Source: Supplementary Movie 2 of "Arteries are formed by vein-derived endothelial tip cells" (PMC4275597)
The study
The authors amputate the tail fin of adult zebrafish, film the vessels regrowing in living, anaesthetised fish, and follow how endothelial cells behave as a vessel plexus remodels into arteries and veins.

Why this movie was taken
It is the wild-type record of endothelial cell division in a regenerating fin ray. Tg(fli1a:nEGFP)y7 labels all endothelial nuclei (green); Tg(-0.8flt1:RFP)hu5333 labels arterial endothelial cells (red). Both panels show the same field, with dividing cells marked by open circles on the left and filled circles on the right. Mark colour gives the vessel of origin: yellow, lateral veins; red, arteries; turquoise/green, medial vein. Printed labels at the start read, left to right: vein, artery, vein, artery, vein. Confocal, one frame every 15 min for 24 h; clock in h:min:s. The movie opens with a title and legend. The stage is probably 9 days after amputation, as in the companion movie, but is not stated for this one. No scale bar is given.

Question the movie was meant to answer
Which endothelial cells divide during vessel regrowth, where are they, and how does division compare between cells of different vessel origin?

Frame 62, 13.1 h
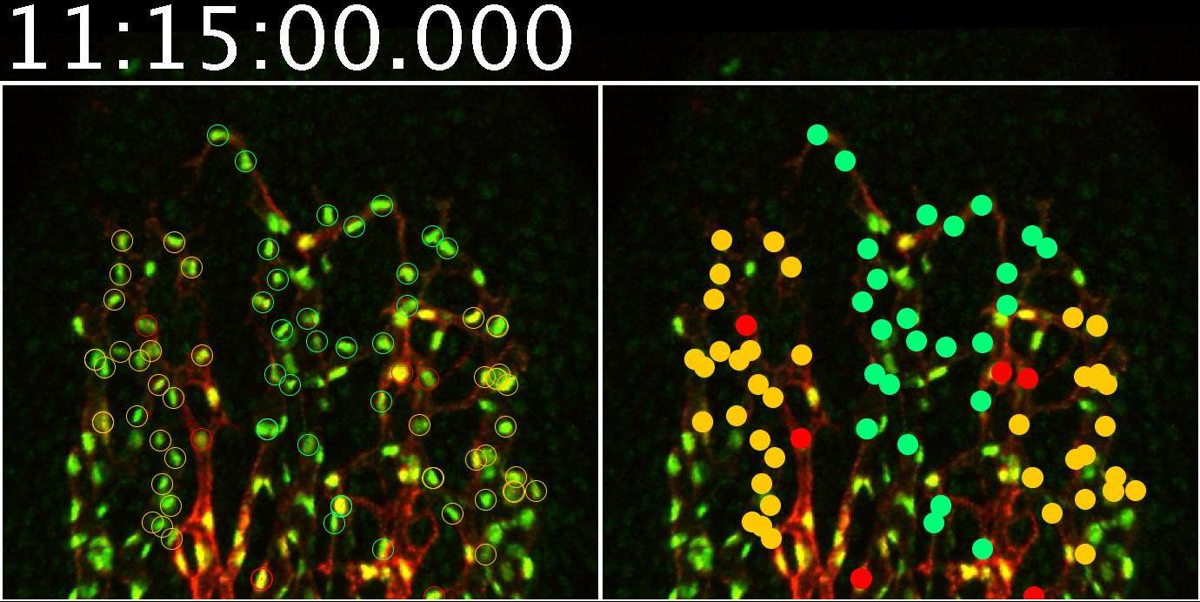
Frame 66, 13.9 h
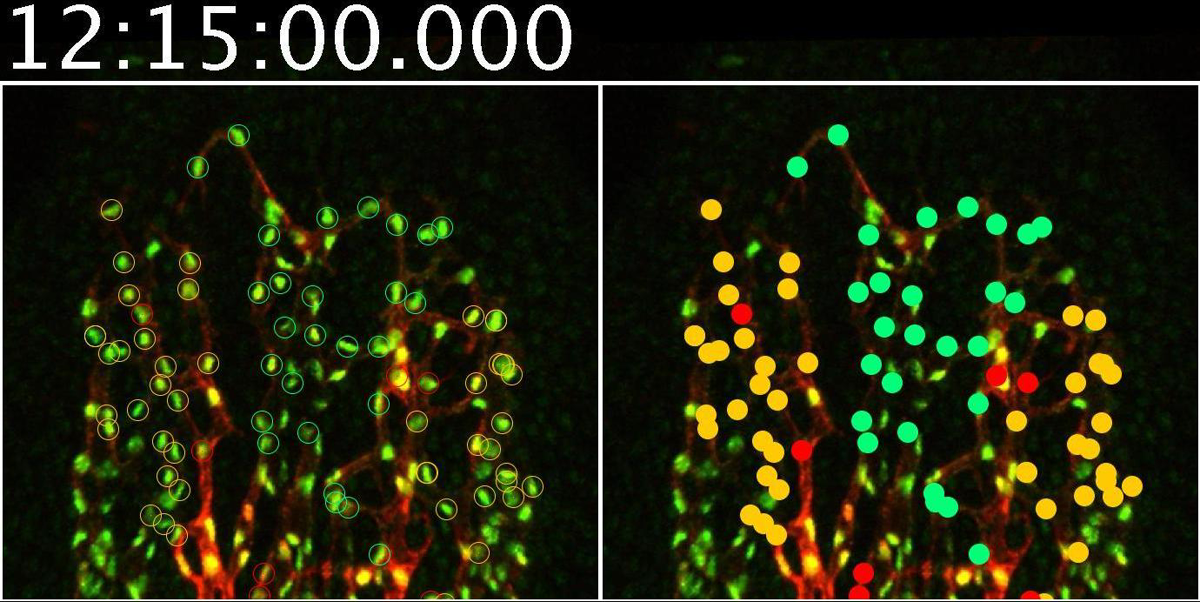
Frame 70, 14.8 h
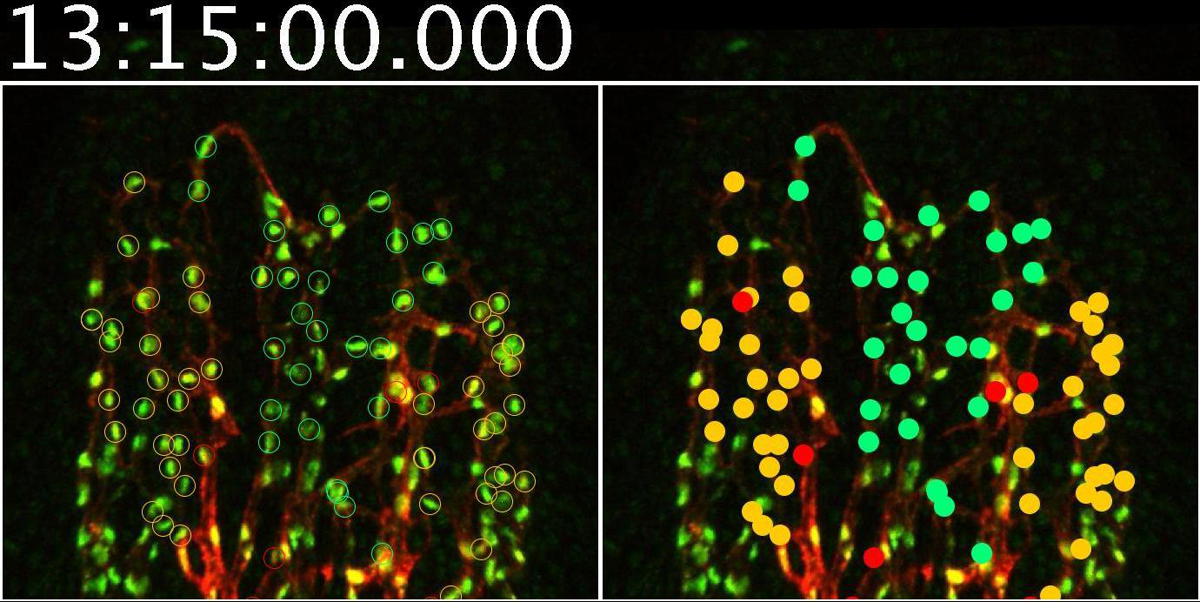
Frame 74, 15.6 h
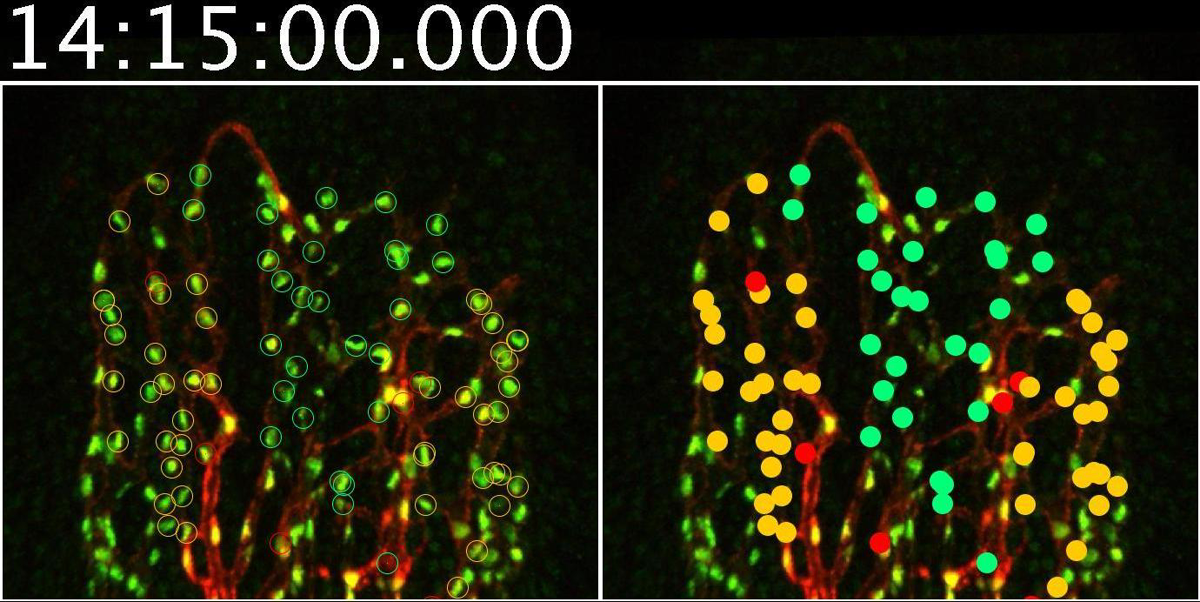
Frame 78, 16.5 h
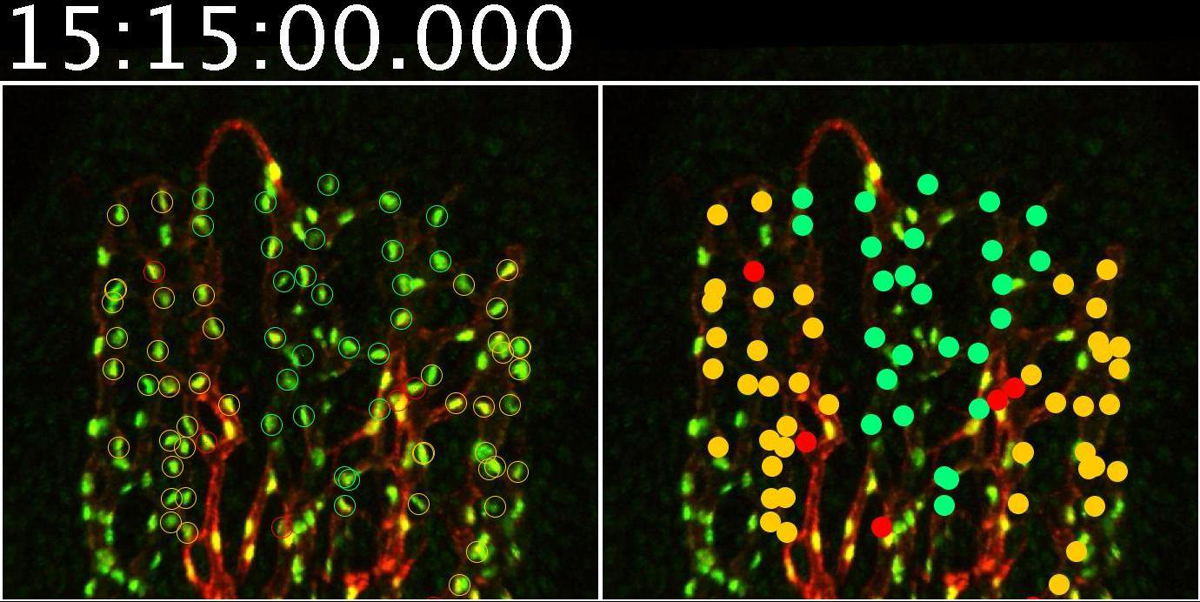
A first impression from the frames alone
An artery appears to be extended by a medial-vein sprout that makes a hairpin turn and grows back toward it. Seen: the sprout climbs distally, its front nucleus rounds a bend at about 12:15, and its process reaches the opposite arch's arterial-side sprout by about 13:15. By 23:45 a long, almost continuous flt1-positive vessel joins this artery to the distal bend, with vein-derived marks along or over it. Inference: the artery is lengthened from its far end by vein-derived cells returning proximally, not by extension of its own tip. Migration of vein-derived cells into arteries is known from other work; the hairpin route is what makes this notable. Lumen, flow and true wall membership are not visible.

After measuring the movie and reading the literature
Vein cells turn back to build an artery
In one regrowing fish fin, both leading cells of a middle-vein sprout climbed to the growth front, made a U-turn and moved back down along what became the far part of an artery, which is the main published conclusion of the study the movie comes from.

What cannot be tested comes first: this is one loop in one fin, in projection, without lumen, flow or depth, and no independent wild-type recording of this stage is supplied.

Within those limits the observation is real. Both leading marked nuclei of the medial-vein sprout (2 of 2) climb, turn and descend. The first is most distal at 11:15 and lies 98 px further back by 15:45. The established artery shifts only about 8 px over nearly that interval, though its template match is moderate. In the unlabelled panel of the same recording, the red path from bend to old artery begins with a dark gap and becomes continuous while the adjacent avascular strip stays dark.

The interpretation needs narrowing. The descending process first meets a sprout of lateral-vein cells that had already reached the artery's tip. At the end, marks close to the vessel are 3 medial, 1 lateral and 0 artery-derived within 6 panel pixels, or 4, 3 and 1 within 10, with medial marks mostly distal and the artery-derived one at the base. Two venous sources therefore appear to build this segment. That they lie in its wall is inferred.

Some measurements go against a simple story. Returning is not exclusive to vein cells: artery-derived tracks shift back by at least 25 panel pixels in 3 of 5 wild-type and 4 of 9 mutant cases, so part of the 25-pixel counts may be tissue shift or arterial movement. My first count of returning medial tracks, 8 of 15, became 5 of 13 to 7 of 15 with other linking settings. At 40 pixels it is 3 to 5, still against 0 of 12-13 in the single cxcr4a mutant fin.

A further detail is that red is stronger first in the ascending limb, then in the descending one, as a bright group crosses the bend between frames 75 and 99. One nucleus was followed by eye into the descending limb; at least one other lies outside the bend. Reporter switching is not excluded.

None of this is new as a finding. The paper's title and abstract state that vein-derived tip cells form arteries and migrate backwards. Figure 2c draws this same hairpin and Figure 5 shows the mutant failing to turn. Supplementary Figures 3 and 4 use the same field for division only. What remains, the meeting order and the reporter shift, was seen once and is a minor detail.

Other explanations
1. Tissue or stage drift alone: about 3%. Artery-derived cells also shift proximally over 24 h and the template match is moderate, but in the decisive 4.5 h the leader moves 98 px against about 8 px for the artery.
2. Overlap in projection without joining: about 10%. The path brightens against a dark gap, but no z data exclude it and the count depends on distance: 3+1+0 marks within 6 s1-px, 4+3+1 within 10.
3. The artery extends by its own tip cells: about 4%. The only artery-derived mark near the path is at its base, y 238. Not every nucleus was marked by the authors.
4. The reporter shift is mainly local switching rather than cell movement: about 20%. A bright group passes the bend, but only 1 nucleus was followed down the limb by eye, and membrane red could change independently.

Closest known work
PMC4275597 (source; opened) is nearest: same result, same fin, same tracked cells. Left as new: only the junction order and the reporter shift in one loop, details of the published result. PMC8918813 (opened): endothelial cells migrate from veins towards arteries in zebrafish embryos; same direction, no regenerating hairpin. PMC10867005 (opened): fin vessel remodelling and Apela; no returning-cell tracks in the passages read. PMC6294260 (abstract only): venous cells move upstream and displace arterial cells, making a vein; different outcome. PMC10991410 (abstract only): retinal tip cells give rise to arterial cells in mouse; same principle, different tissue.

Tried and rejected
Background phase correlation for drift: failed. First limb comparison of RFP: apex detection locked to the panel border, redone with fixed bands. Automatic nucleus peak list on the kymograph: returned nothing in any frame, a failed detector, so only the kymograph image and close-ups are used. Return counts rerun with three linking gates because a check was approximate: the 8 of 15 became 5 of 13 to 7 of 15. Movie 1 as a repeat: same recording. Return as a purely venous behaviour: rejected, artery-derived tracks also shift proximally.

